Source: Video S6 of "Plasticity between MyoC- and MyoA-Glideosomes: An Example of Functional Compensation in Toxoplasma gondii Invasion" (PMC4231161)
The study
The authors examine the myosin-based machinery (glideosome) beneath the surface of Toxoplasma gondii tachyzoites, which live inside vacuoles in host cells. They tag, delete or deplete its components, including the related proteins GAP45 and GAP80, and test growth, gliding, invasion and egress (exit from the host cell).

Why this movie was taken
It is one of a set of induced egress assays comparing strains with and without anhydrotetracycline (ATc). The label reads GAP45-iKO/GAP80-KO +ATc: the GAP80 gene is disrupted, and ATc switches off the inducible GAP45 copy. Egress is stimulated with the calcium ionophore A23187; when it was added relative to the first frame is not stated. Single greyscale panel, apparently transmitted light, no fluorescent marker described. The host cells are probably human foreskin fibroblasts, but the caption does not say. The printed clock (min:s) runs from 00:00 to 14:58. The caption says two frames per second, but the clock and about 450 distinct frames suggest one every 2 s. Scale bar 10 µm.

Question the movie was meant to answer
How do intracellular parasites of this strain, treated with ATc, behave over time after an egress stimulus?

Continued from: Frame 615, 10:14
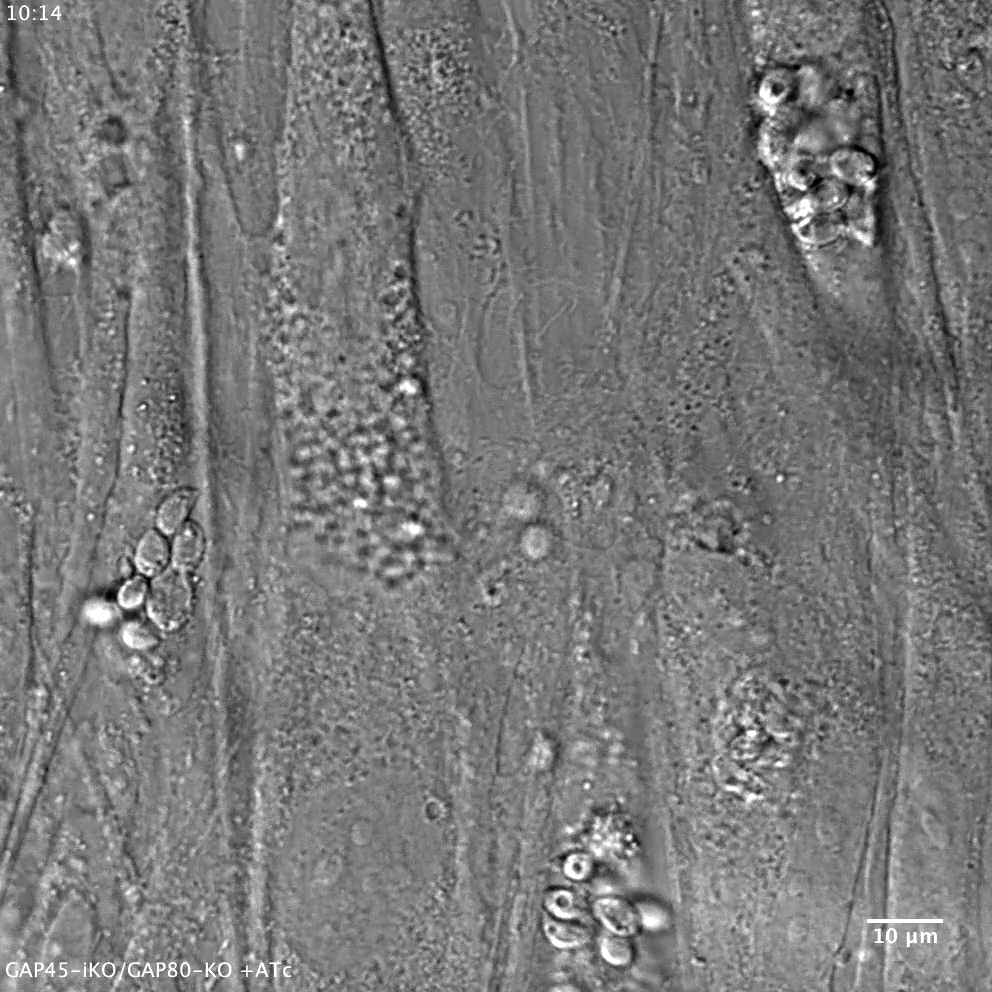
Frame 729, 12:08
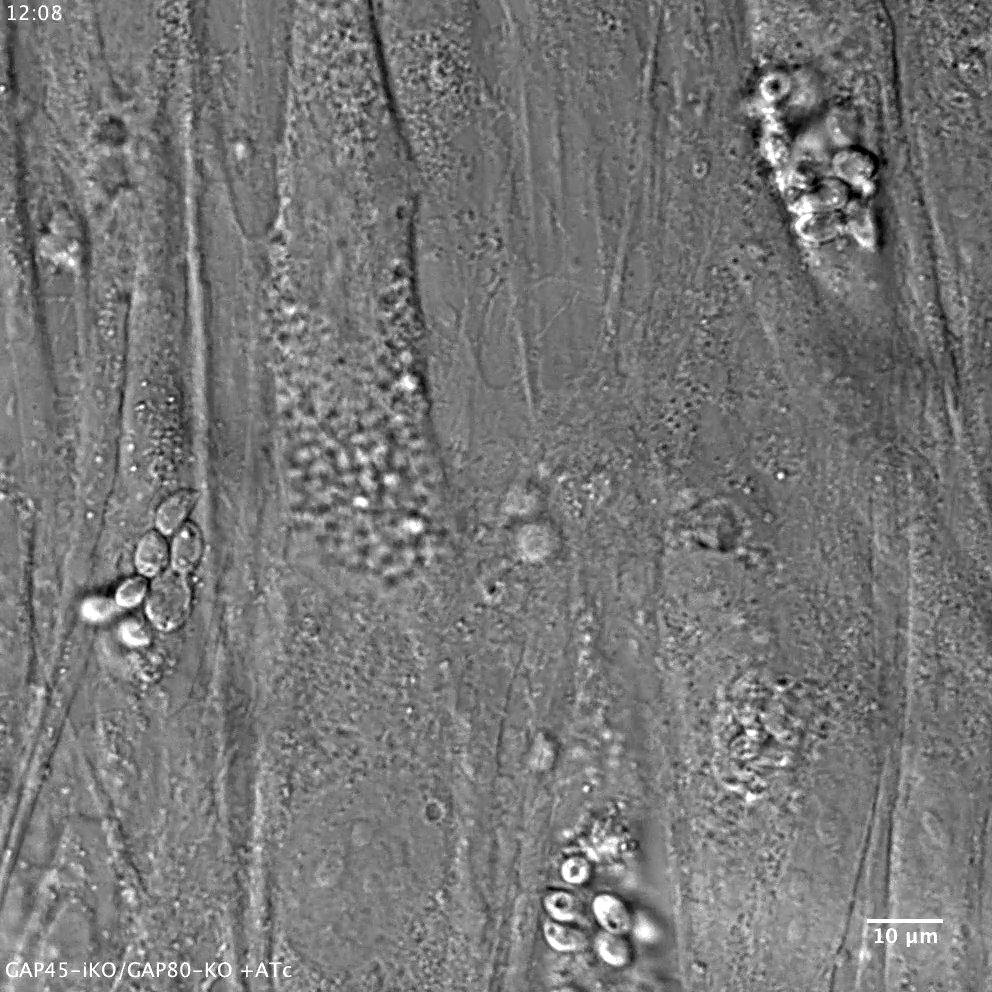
The parasites turn and slip in place while the host cell continues to deteriorate; over 114 s no tachyzoite leaves its group. The clearest activity is in the lower central vacuole, where one oval parasite swings its long axis to a steeper angle, mostly between 10:14 and 10:54, and brightens, while the defocused neighbour touching it slips a further 1-2 µm. A turn that coincides with a neighbour's slippage looks like one body giving way against another, although residual motor activity could also pivot a tethered parasite. The displaced parasite beside the left-hand vacuole stays within about a micrometre of its place, and its lower neighbour turns or tilts slightly. The upper-right group shifts only slightly, so the earlier slide there did not start sustained movement. That favours release of packing strain over a motor gaining traction.

In the central host cytoplasm, the smooth round body widens gradually from about 4 to 5 µm, and a nearby granular patch takes on a rounded outline. Both probably reflect swelling or vacuolation under prolonged calcium load, with some focus contribution. Host damage is therefore progressing without freeing the parasites, as expected if they lack the propulsion to push out. A matched control is needed to attribute this to losing GAP45 and GAP80.

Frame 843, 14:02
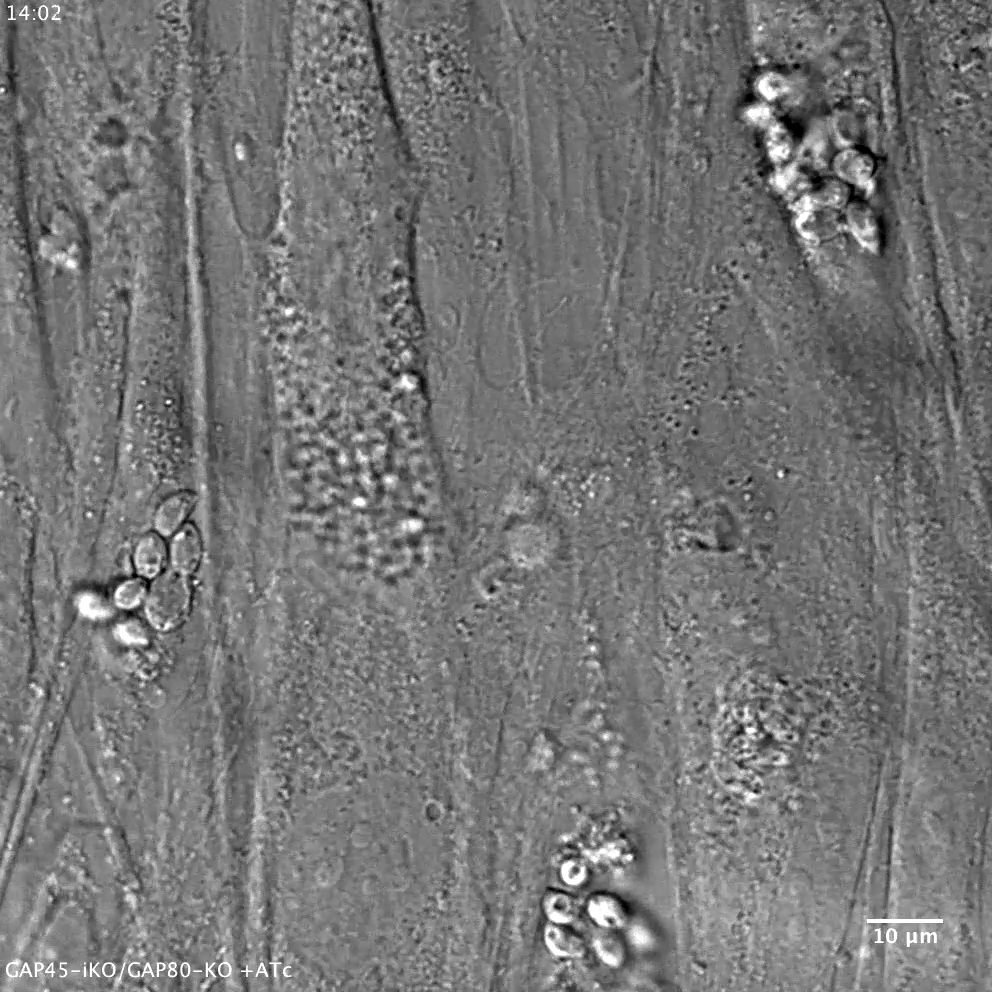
The tachyzoites remain caged almost two minutes later, so the assay is nearing its end with no visible egress. The displaced parasite beside the left-hand vacuole stays within about a micrometre of its place, and its lower neighbour only flattens or tilts slightly. In the upper-right group, a bright compact body gradually bulges past the outer rim near the upper end; it may be a parasite lifting out of focus or a host bleb. The round body above it loses its dark centre, and one parasite at the lower tip takes on a clearer, tapered outline. In the lower central vacuole, the parasite that turned earlier becomes shorter and brighter in outline, and the one below it tapers. All of these look like turns, tilts or bulging in place, with no directed travel. The lower-right group barely changes.

The host cytoplasm keeps altering slowly: dark puncta stand out in a trail below the upper-right group, and the smooth round body widens to about 6 µm and fades. Organelle fragmentation and swelling under calcium load are plausible, but a bleb rising out of focus would also broaden and fade.

Such prolonged confinement makes a merely delayed response less likely and fits loss of effective propulsion, although these images cannot show whether perforin secretion or vacuole rupture was complete.

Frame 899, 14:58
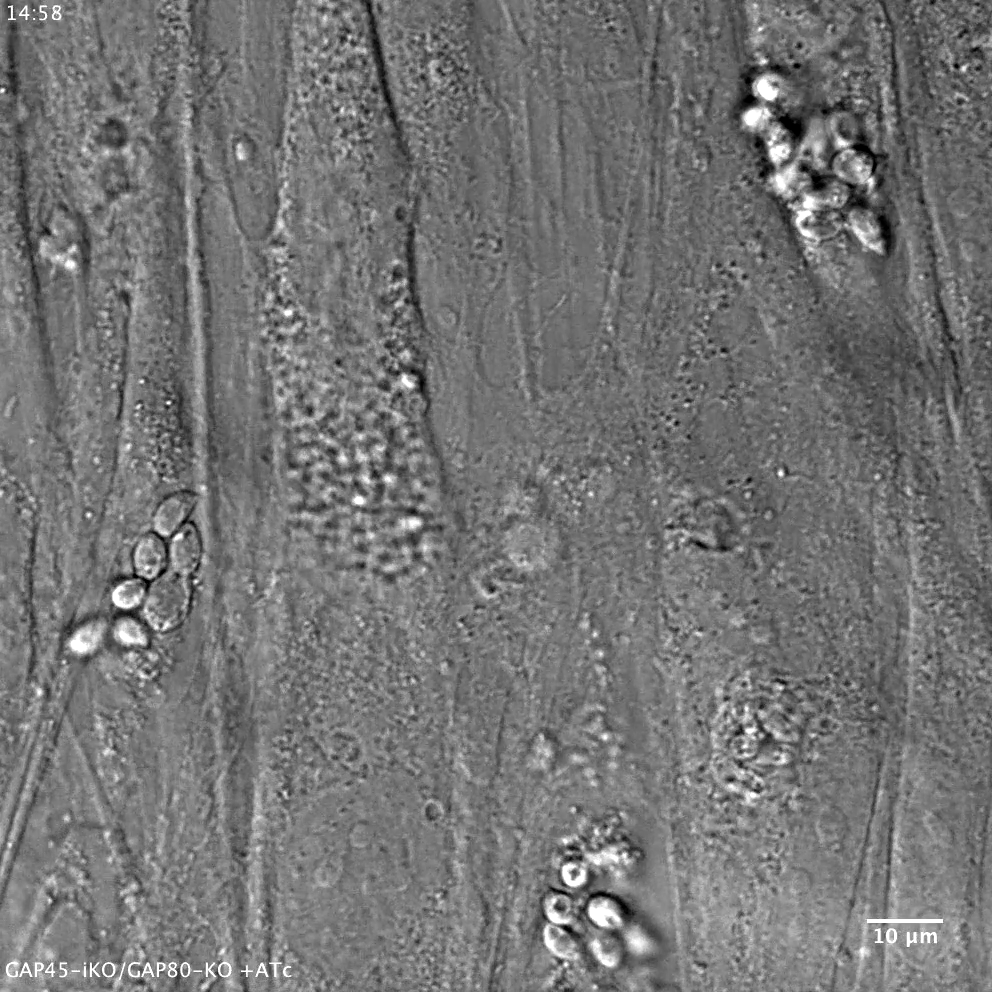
One tachyzoite beside the left-hand vacuole finally moves, and it is still moving when the movie ends, but neither it nor any other parasite has clearly left its group. It holds nearly still until about 14:32, then pivots and travels roughly 4 µm along the outer side of the group by 14:58, changing from a rounded to an elongated outline aligned with the adjacent host fibre. It loses contact with the parasite it had rested against and ends beside the next one, with a narrow gap between them. Its mean speed is about 0.17 µm per second, briefly nearer 0.3. That is well below typical gliding but within the range reported for motor-impaired tachyzoites: 0.2 without myosin A and 0.5 without GAP45 [PMC3954763]. Some of the apparent travel is probably the body tilting into view.

This late step weakens my earlier preference for passive strain release: residual motor activity is now a serious candidate, alongside a loosening attachment or host retraction. Whether it was the start of an exit cannot be known.

The lower-right group and the others barely change. Fifteen minutes of confinement fits severely impaired propulsion after loss of GAP45 and GAP80, but membrane rupture remains unproven and the matched controls are needed to assign the cause.

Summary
Toxoplasma tachyzoites normally leave host cells when calcium triggers microneme secretion, including a perforin that weakens the vacuole membrane, and activates myosin-driven gliding. GAP45 anchors the myosin A motor beneath the plasma membrane; GAP80 serves a basal myosin C complex. Here GAP80 is disrupted and GAP45 should be depleted by ATc.

At 00:00 the parasites sit in compact clusters. Three vacuoles then respond in turn: the lower central from about 02:00, the upper-right from about 02:30 and the left-hand from about 03:54, when the host edge beside it also fades. Their parasites become distinct and the change largely levels off by 06:00; the lower-right group never responds clearly. One left-hand parasite slides about 3 µm outward from 06:38 to 07:50, then stalls; an upper-right one slides about 3 µm from 08:40 to 09:28; a lower central one turns from 10:14 to 10:54 as its neighbour slips. The displaced left-hand parasite travels about 4 µm more from 14:32 and is still moving at 14:58, but none has clearly dispersed. Host cytoplasm meanwhile changes slowly, probably from calcium stress: a round body grows from under 2 µm at 08:30 to over 6 µm.

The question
After the stimulus, the parasites become distinct and shift locally but stay grouped for the whole recording, with no clear egress. The movie answers the descriptive question clearly for the visible vacuoles: the 03:54 and 06:36 frames show the parasites becoming separate in place, and 12:08 and 14:58 show them still clustered. The companion movies sharpen the contrast. Wild-type and MyoC-KO parasites disperse from about 02:30, GAP45-iKO without ATc by 03:45, and this same strain without ATc spreads from about 03:00 and is well dispersed by 05:00. The failure therefore accompanies ATc in this strain. GAP45-iKO with ATc also stays grouped through 14:58, so loss of GAP45 alone can account for most of what is seen, and this movie does not reveal an added effect of losing GAP80. This is one field per strain, and the time of ionophore addition is not stated for any of them.

The cause is answered only partly. Slow, brief displacements fit impaired propulsion, but membrane rupture is not visible and GAP45 loss is not measured here. Other work found that GAP45 loss strongly blocks egress although extracellular parasites could still glide, some slowly [PMC3954763], so failed egress need not mean complete immobility.

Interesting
1. Vacuoles switch in sequence, two minutes apart, without dispersing (02:00-06:00), while host areas keep nearly constant contrast. Perforin may have permeabilised each vacuole and host cell while propulsion failed, though host contraction or local focus could contribute. Confidence that it is biological is moderate to high, that it is permeabilisation low to moderate. A fluorescent protein secreted into the vacuole should leak into host cytosol at each switch if so.

2. One left-hand parasite moves in two episodes separated by about six and a half minutes of creeping or near-rest (06:38-07:50 at about 0.04 µm per second and 14:32-14:58 at about 0.17). The second is as fast as gliding reported for parasites without myosin A, so residual motor activity is a fair candidate, beside packing strain or host retraction; confidence in any one is low. Cytochalasin D with drug-resistant host actin would test whether parasite actin is needed, and three-dimensional tracking would exclude tilting.

3. The lower-right group shows no measurable contrast change in fifteen minutes. Vacuole age, ionophore access, differences in GAP45 depletion or focal depth could explain this. Confidence that the difference is biological is low to moderate. Imaging a parasite calcium reporter through depth, then staining the same vacuoles for GAP45, would separate these.

